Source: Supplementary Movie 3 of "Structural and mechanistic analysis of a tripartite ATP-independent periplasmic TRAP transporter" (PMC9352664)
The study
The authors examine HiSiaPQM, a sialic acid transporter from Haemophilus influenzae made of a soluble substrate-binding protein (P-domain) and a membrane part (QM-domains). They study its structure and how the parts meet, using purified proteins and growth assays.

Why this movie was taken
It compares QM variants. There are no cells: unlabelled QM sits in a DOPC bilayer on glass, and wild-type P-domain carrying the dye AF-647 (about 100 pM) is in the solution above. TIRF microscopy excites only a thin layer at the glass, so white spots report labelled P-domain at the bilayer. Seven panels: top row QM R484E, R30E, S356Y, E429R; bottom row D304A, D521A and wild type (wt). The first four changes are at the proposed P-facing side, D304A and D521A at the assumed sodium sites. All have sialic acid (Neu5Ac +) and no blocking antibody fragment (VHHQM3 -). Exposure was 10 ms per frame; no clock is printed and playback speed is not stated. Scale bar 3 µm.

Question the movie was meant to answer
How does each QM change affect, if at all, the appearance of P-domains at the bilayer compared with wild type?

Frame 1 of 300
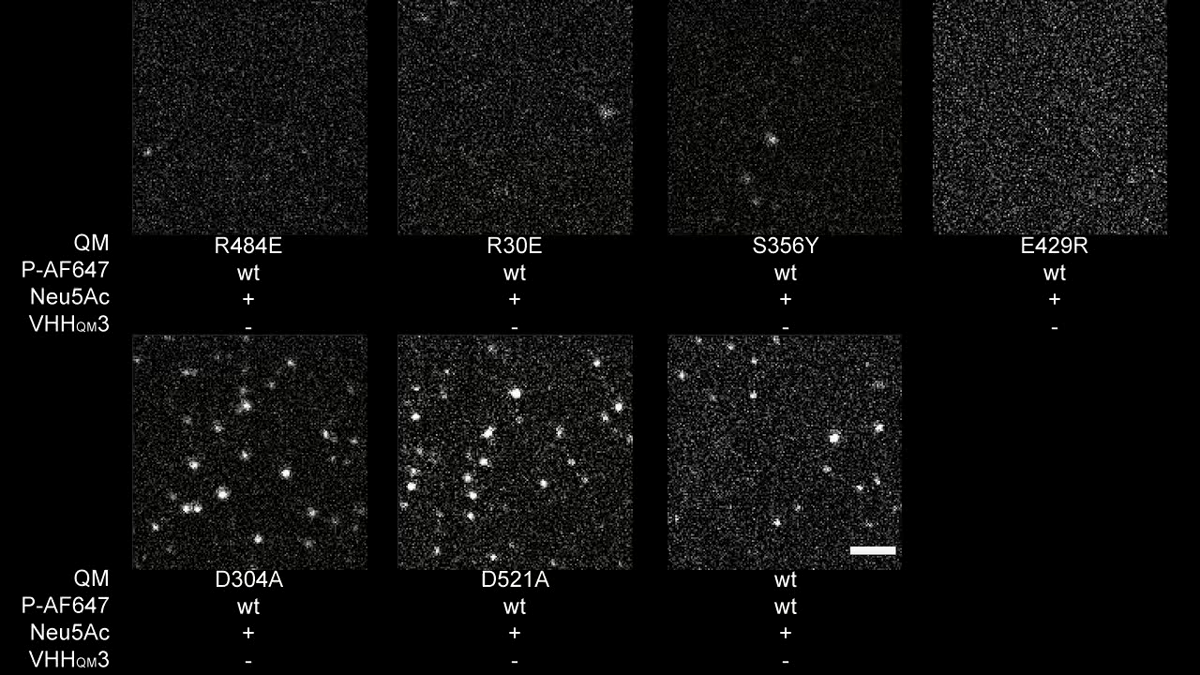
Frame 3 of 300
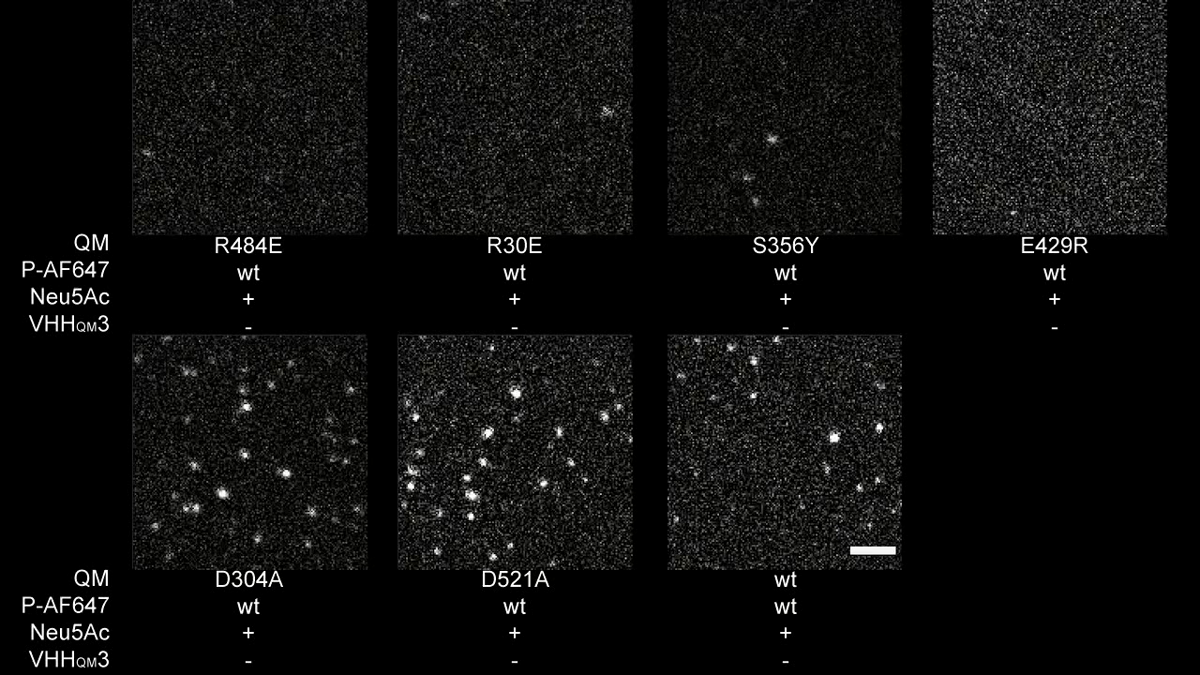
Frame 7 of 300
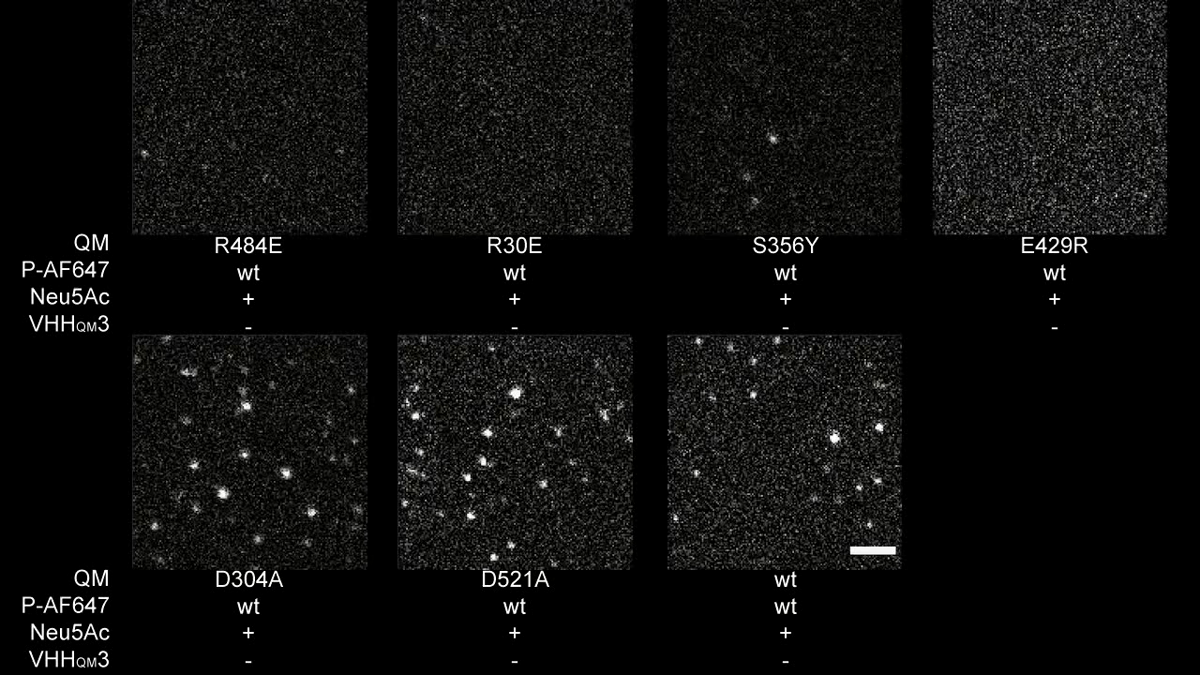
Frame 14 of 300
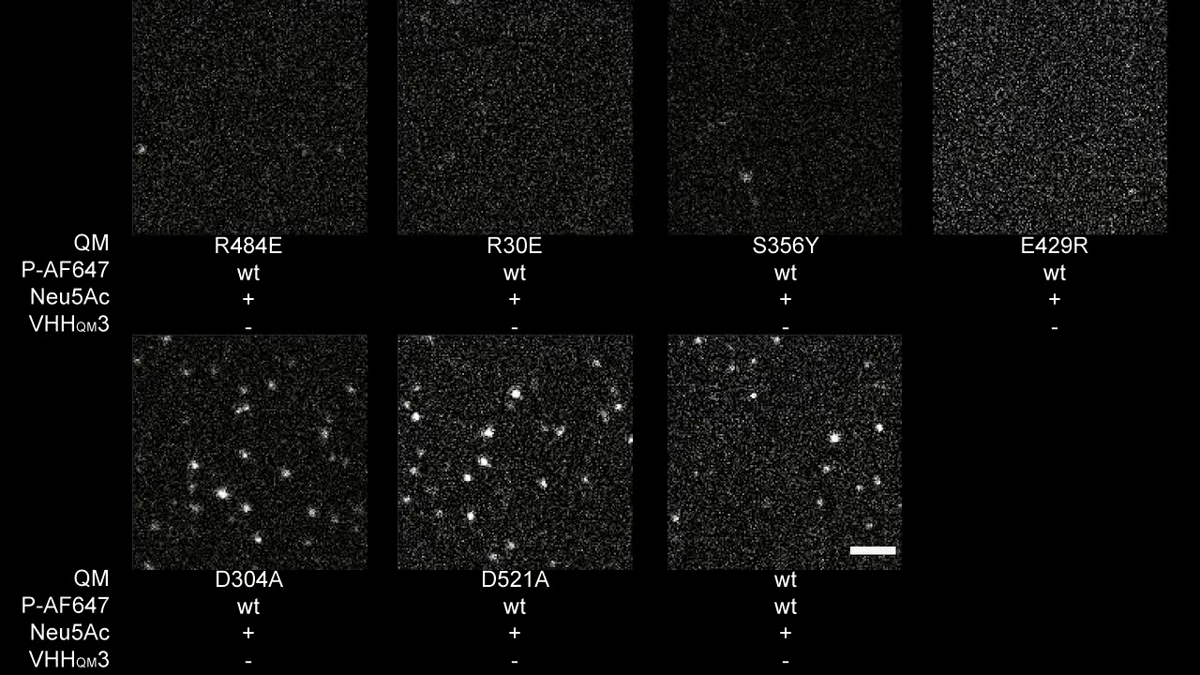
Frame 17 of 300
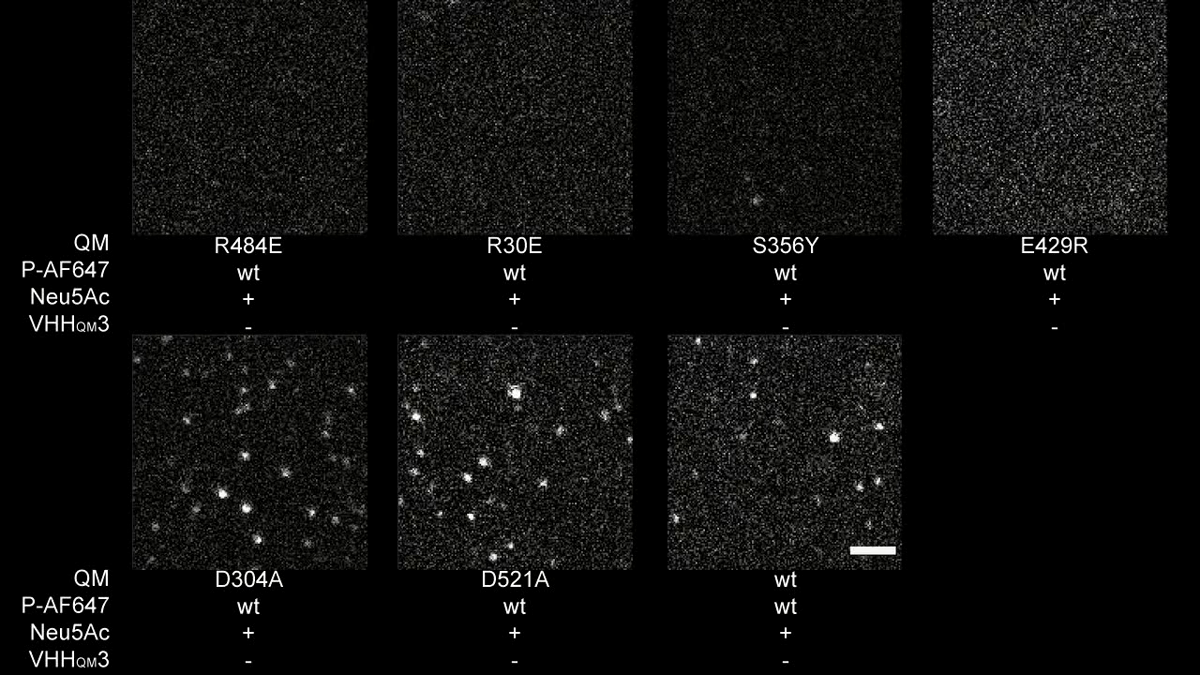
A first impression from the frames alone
Sodium-site variants may hold P-domain longer than wild-type QM, not merely as well. The counts in my notes give about 25, 25 and 16 clear P-domains at frame 1 for D304A, D521A and wild type. Averages over the first 50 exposures are about 21, 18 and 10. Relative to its own start, wild type therefore thins fastest; at frame 50 few wild-type spots remain while D304A still shows more than ten. Later visitors hint the same way. A D521A P-domain at a place empty in frame 1 stays from about 57 to beyond 93, whereas wild-type visitors at new places often last about four exposures. If real, losing a presumed sodium-site aspartate could trap the docked complex at a step that sodium normally helps to complete. Different QM density, stickiness or laser dose in each recording would also explain it, and one field per variant makes this tentative.

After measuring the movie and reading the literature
Brief protein visits dominate one wild-type recording only
Partner proteins already bound at the start are not lost measurably faster from the normal transporter than from two sodium-region variants, but newly arriving ones leave sooner in the single normal recording; a normal-transporter recording without sugar also lacks that surplus of short visits, so the variants are not shown to be the cause.

The tests that would settle this, replicate fields, two laser powers, QM density and sodium variation, cannot be run on these files. What can be measured splits the finding in two.

P-domains already bound at the start do not show it. After 50 exposures 4/17 remain on wild type, 12/32 on D304A and 10/29 on D521A (p=0.36 and 0.52); by frame 61 it is 4/17, 6/32 and 9/29. Whole survival curves agree (p=0.68 and 0.86), as do tracks at six settings. D304A looks best at frame 50 because a bunch of its spots vanishes around frames 44-55. The variants do begin with more spots, 33 and 36 against 20, but that is not longer holding. Counts fall 8- to 12-fold without recovering, which suggests dye loss; that cause is inferred, not tested. A doubling of lifetime would be caught only about two times in three.

Late visitors do show something, and it went against my first reading. Among bright visits to sites dark at the start, those of six frames or fewer are 23/34 on wild type, 11/39 on D304A and 9/35 on D521A; medians are 5, 12 and 11 frames (p=0.001 each). Such short visits end well before the roughly 40-frame life of the starting spots, so bleaching does not readily explain them. Yet the sodium reading does not follow. Wild-type QM without sialic acid, its sodium sites intact, looks like the variants: 6/22 short, median 14.5. Mean visits are equal, since wild type also has three very long ones. Significance disappears in several selections: immobile visits for D304A at the lower threshold, and D521A at the higher threshold. Many visits in one field count as one experiment.

Seen, then: in one field each, wild type with sialic acid has more brief visits than the two variants. Untested: whether this repeats, and whether transport activity, sodium sites, mobility or the particular bilayer is responsible. A speculative reading, about 7%, is that a working cycle hastens release.

The paper plots only track rates, from 90 recordings per condition, and finds both variants like wild type; it states that dwell distributions were not analysed further. Its table and figure swap the two variants' values. A later structure says neither residue is involved in sodium binding. The nearest paper reports longer stays for locked-closed P-domains, a different manipulation.

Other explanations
1) Sodium-site loss traps the docked P-domain: about 5%. For: late visits longer in both variants (p=0.001); D304A cohort nominally higher at frame 50. Against: wild-type QM without Neu5Ac shows the same (10/22 long); cohort not different; sodium never varied; a later structure says neither residue is involved in Na+ binding.
2) Productive cycling shortens visits, so wild type + substrate is brief while either removing substrate or disabling transport is not: about 7%. For: fits three of three non-cycling fields against one cycling field. Against: n=1 field each; no ion gradient was present; few very long wild-type visits.
3) More mobile P-domains or crowding in the variants: contributes, about 40%. For: non-stationary visits 30/56 (D304A) and 21/55 (D521A) against 13/38 in wt; smeared projections and Supplementary Fig. 19 tracks. Against: immobile-only selections still differ at some settings.
4) Different laser dose, focus or display gain: about 30%. For: noise SD about 17 to 30 across panels, more very bright spots in variants. Against: brightness-selected visits still differ.
5) Different QM density or P-domain amount explains starting counts: about 75% for that part only; not measured.
6) Multi-dye or stuck particles: one D304A spot lasts all 300 frames. Minor.

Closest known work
PMC10774421 (opened) is nearest: same assay, locked-closed P-domains are more mobile and stay in the membrane plane longer than wild type. Same: prolonged stay when a non-native state is used. Different: P-domain lock, no sodium-region variants, no dwell distribution in the passages read. Left as new: only the visit-length difference in these fields, unreplicated. PMC9352664 (source, opened): binding rate for these variants, not dwell. PMC10942642 (opened): D304 and D521 not involved in Na+ binding; weak SiaP-SiaQM affinity. PMC9971032 (opened): Na1/Na2 site mutants of PpSiaQM abolish transport; no P-domain dwell in passages read. PMC11801797 and PMC5698293 (opened by search words; nothing relevant returned). Five searches found no dwell time for these variants.

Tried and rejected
My first draft called the finding not real; the visit tests added afterwards went against that, so it is narrowed. Movies 2 and 4 as replicates: rejected, same recording. Tests the claim needs but which cannot be run here: replicate fields, two laser powers, QM density by a second colour, sodium variation. Supplementary Movie 1 shows labelled VHH, not P-domain. A check stopped on memory after its fits; site traces were redone in a check. Run counts vary slightly between checks because of how sites already lit at frame 1 are excluded and the box size.

